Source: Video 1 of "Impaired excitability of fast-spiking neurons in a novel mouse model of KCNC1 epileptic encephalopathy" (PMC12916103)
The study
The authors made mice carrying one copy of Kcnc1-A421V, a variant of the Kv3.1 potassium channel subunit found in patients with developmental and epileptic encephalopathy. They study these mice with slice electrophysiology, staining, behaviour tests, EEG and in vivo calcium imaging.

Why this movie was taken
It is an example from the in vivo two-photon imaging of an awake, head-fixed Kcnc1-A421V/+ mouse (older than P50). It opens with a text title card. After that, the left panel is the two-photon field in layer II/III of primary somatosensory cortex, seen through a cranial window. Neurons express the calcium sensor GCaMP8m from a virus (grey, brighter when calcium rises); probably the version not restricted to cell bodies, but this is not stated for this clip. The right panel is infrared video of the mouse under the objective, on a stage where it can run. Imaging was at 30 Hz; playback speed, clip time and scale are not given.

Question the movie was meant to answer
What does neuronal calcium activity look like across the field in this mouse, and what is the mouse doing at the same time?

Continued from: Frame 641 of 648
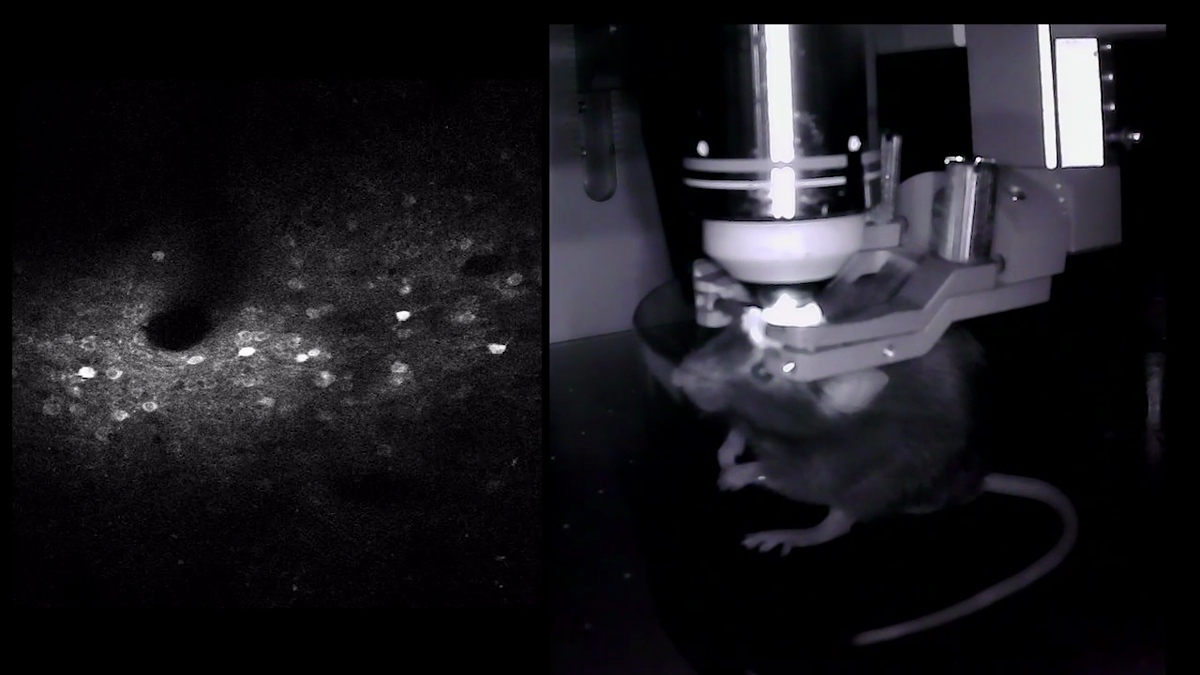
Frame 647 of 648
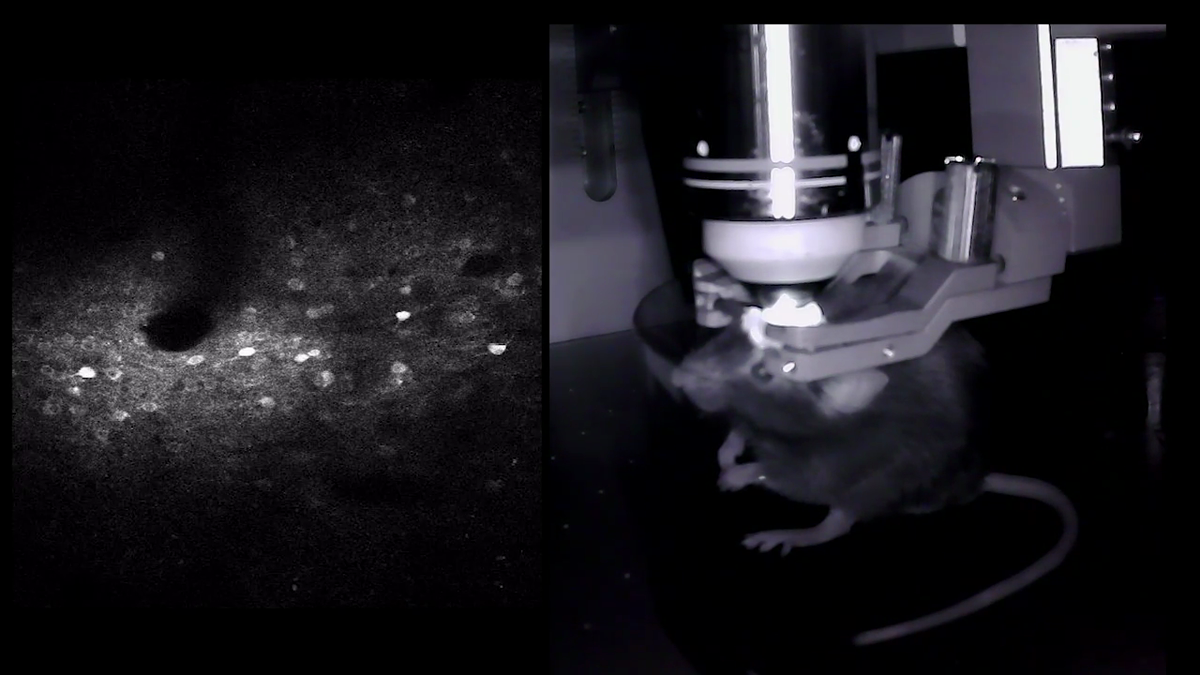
Layer II/III ends the movie in its resting mode, with a small shared neuropil rise and no new discharge. Calcium in the neuropil goes up by less than a tenth over most of the labelled tissue, well within its usual range, while the patch that had just been active gains little. Weak common input to dendrites and axons is enough to explain it.

Individual cells follow their own courses. The ring-shaped neuron below the vessel loses more than half of its remaining contrast, which fits calcium clearing after its recent bout. A small soma in the sensor-rich patch brightens further, probably with a bout of its own. The pair of rings near the bright soma hardly changes. The fine structure of the field matches the previous image as well as usual, so a shift of the tissue through the imaging plane is not needed, although slight depth changes could affect single neurites.

The mouse remains still. Across the clip, one brief, broad discharge accompanied a jerk-like movement, while weaker activity passed without one. Impaired fast-spiking inhibition remains a plausible cause, not one measured here.

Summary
Layer II/III pyramidal neurons excite one another while local interneurons restrain them. From other work, Kv3.1 lets fast-spiking interneurons fire at high rates (PMC13495576), and in cultured cells A421V alone carries almost no current and leaves less than half the normal current when mixed with wild type (PMC13296753), so it could weaken this restraint. GCaMP8m reported calcium in somata and neuropil. Times are frame numbers because clip time is unknown, and the calcium image renews only about every fifth frame.

After the title card, activity was sparse through frame 397: single neurons, or occasionally two together, brightened and faded on a neuropil that varied by about 10%. By 399, neuropil calcium had doubled across most of the labelled tissue, with many somatic rings, as the mouse made a brief jerk-like movement. Half of the added neuropil signal was gone by 403 and nearly all by 419, while somata outlasted it and a strip below the vessel briefly fired again at 413. Later fluctuations, including those at 433 and 503, stayed within the pre-discharge range. Two weak pulses exceeded it slightly: one field-wide at 577 and one regional at 635. None had a visible jerk. Recurrent excitation probably outran inhibition in the discharge, but interneuron firing was not measured.

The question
The movie answers partly. Activity in this mouse is mostly sparse, interrupted by one brief, broad discharge (399, clearing by 419). The mouse is otherwise quiet, without running. During the discharge its forepaws flick up and return by 409, its snout and trunk shift, its hind foot slides forward and its tail swings out; hind foot and tail rest in new places afterwards, which supports real movement. The coincidence is clear, but a single event cannot show which came first: cortex could drive the jerk, or the jerk could send sensory input to this somatosensory field. Without electrical recording or a wild-type animal, the clip cannot establish that the discharge is epileptiform or due to A421V.

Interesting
1. The weak pulse at 577 recruits about a fifth of monitored cell-body positions, and 13 of those 19 were also active in the discharge. A strongly connected subset could join first, or shared input or arousal could select it. Confidence is moderate for the overlap and low for a link to excitability. Test with longer recordings, EEG, pupil tracking and wild-type littermates.

2. After the volley, two neurons below the vessel brighten again at 413, and another soma climbs to a peak near 419. This could be local after-firing or a slight depth change; stable tissue structure favours firing. Confidence is moderate. Test with original 30 Hz data and a calcium-insensitive red marker to correct motion.

3. Neuropil calcium falls before somatic calcium: at 403, about 47% of the added neuropil signal remains against 77% in responding somata. Thin processes may clear calcium faster, or some cells may keep spiking. Confidence is moderate. Test with soma-targeted GCaMP and cell-attached recording. The brightest filled somata cannot be used for this comparison, because they are near the top of the display range.

